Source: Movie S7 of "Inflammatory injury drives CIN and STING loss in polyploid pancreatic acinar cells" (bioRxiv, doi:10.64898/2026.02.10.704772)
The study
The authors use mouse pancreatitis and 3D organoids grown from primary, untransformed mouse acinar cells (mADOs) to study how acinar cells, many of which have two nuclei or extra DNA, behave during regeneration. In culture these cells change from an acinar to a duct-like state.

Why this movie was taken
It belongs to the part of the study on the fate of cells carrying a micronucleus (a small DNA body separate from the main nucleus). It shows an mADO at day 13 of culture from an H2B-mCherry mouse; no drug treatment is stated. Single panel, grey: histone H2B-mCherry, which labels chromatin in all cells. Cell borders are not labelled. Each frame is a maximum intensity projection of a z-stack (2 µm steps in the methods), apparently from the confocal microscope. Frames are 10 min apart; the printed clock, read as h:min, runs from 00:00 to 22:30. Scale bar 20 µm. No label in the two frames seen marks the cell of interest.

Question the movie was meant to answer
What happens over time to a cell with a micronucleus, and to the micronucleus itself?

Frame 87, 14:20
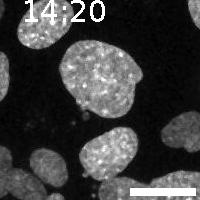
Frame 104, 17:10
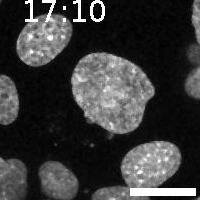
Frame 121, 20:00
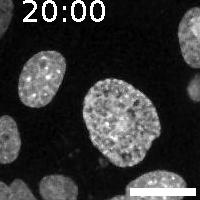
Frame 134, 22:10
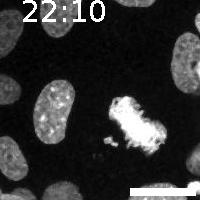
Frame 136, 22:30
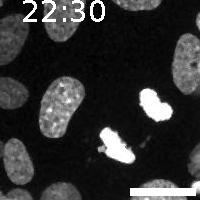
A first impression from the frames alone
Anaphase proceeds with a bright chromatin body still off the plate near one pole. Seen: a compact two-part body separates from the plate's flank by 22:00, is still isolated at 22:10, and remains beside the poleward face of one set at 22:30. It is much brighter than the rod and emerges from the main chromosome mass. Inference: these are probably uncongressed main chromosomes, so one division seems to carry two different errors. Known: an unattached kinetochore normally delays anaphase. The chromosomes may instead be attached to one pole in a way that satisfies the checkpoint, or be acentric, or the checkpoint may be weak in this large cell. This would leave unequal daughters and perhaps a new micronucleus.

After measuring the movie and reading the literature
Division starts with chromosomes stranded near one pole
In one filmed mouse pancreatic cell, the chromosomes began to separate after about 100 minutes of mitosis although a small bright clump of chromatin was still stranded about 9 micrometres from the plate, and the nearer set of chromosomes then moved up against it.

A chromosome that has not reached the metaphase plate should hold back anaphase. The tests that would identify the stray chromatin here and explain its escape (centromere, Mad2 and tubulin labels, the z-stack, daughter counts) cannot be run on this movie; what follows is one cell, one division.

What is seen is clear. At 22:00 a two-lobed body lies 8.6 µm from the plate along the later division axis, with a 1.2 µm gap. At 22:10 the main mass is already widening; the body is 9.0 µm away and the gap 2.4 µm. Ten minutes later two sets are 13 µm apart, and the lower-left set has moved up to the body, which becomes a dim lobe on its poleward face. The body is far above background, but dimmer than the clipped plate.

The body did not simply break off at 22:00. Off-plate chromatin on that side shrinks from 15% to 6% between 21:00 and 22:00, with pieces near the same place from 21:20, though these cannot be followed as one object. This looks like slow congression that never finished, probably by one to a few chromosomes of the main nucleus (about 70%). Micronuclear or bleb chromatin is the main rival: Fig 4A shows that a micronucleus can condense brightly. The dim rod is a separate object up to 22:00; it is missed at 22:10, so its match to the faint fragment between the sets is likely, not shown.

From envelope breakdown to anaphase took 90-110 min; the paper plots 10-50 min for 50 mitoses. A checkpoint delay is a reasonable inference, and makes an absent checkpoint unlikely. It does not tell satisfaction by one-pole attachment from a weak checkpoint or slippage. A T-shaped mass early on fits a transient multipolar spindle, but no poles are visible. The film ends at 22:30: unequal daughters or a new micronucleus are possible, neither is seen.

No clear repeat was found in 0 of 4 other movies, of which only S6 and S8 could have shown one. Fig 2D has an uncommented bump beside a plate ten minutes before separated sets. The paper covers this movie with 'repeated mitotic errors' and names lagging chromosomes and bridges.

The behaviour is known: in RPE-1 cells misaligned chromosomes delay mitosis, lose Mad2, and 16 of 72 such cells missegregated. What is left as new is one undrugged, untransformed example. Imaging centromeres, Mad2 and tubulin every 1-2 min, with daughter counts in large and small nuclei, would settle cause and frequency.

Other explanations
1. Chromatin from a micronucleus or nuclear bleb, or acentric fragments: about 20%. For: small bodies lie on the same lower-left side before mitosis; Fig 4A shows a micronucleus condensing to bright chromatin, so brightness does not exclude this; micronuclear chromatids often misalign. Against: the visible dim body is separate until 133; in a check's paper such cells had normal mitotic timing, here 90-110 min.
2. Part of the plate seen at an angle: about 4%. Against: dark gap in two frames.
3. Another cell or debris: about 2%. Against: joined to the main mass in 131-132.
4. Congressed just before anaphase: about 2%. Against: still apart as the mass widens at 22:10.
5. Early arrival of a daughter chromosome: about 2%. Against: off-plate chromatin from 127.
Separately, weak checkpoint or slippage as the mechanism: not excluded, not measured. Display saturation affects the signal share, not the gap.

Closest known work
PMC9066052 (opened in passages): nearest. RPE-1 after CENP-E inhibitor washout, DLD-1, and spontaneous cases in HeLa. Checkpoint active, NEB-anaphase median 66 vs 27 min, Mad2 lost from stray chromosomes before anaphase, 16 of 72 cells with misaligned chromosomes missegregated. Same: delay, then anaphase with stray chromosomes. Differs: drug or tumour line, with markers.
PMC6051344 (opened in passages): 77.3% of micronuclear chromatids misalign, without mitotic delay. Differs: here mitosis is long and the body joins the main mass.
PMC2719800 (abstract; keyword read in a check had no match): pole coalescence causes misattachment in cancer cells.
PMC6505630, PMC6811537 (abstracts only): micronuclear chromosomes missegregate again; tetraploidy causes errors in mouse embryos.
Left as new: one example in an undrugged, untransformed acinar organoid cell.

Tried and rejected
Saturation as the cause of the gap: rejected, the body is unsaturated and the gap is dark. Debris: rejected by the link in 131-132. Fig 4A as the same division: rejected on timing. Repeated frames: none among 118-136. Repeat in other movies: 0 of 4. Chromosome number from intensity: dropped, because of saturation and unknown ploidy. Brightness as proof of main-nucleus origin: dropped, because of Fig 4A and because the body is dimmer than the plate. 'At least twice the paper's longest mitosis' was narrowed to 'about twice' (90-110 against 50 min). The 58-px scale bar of a check was wrong and corrected in a check.

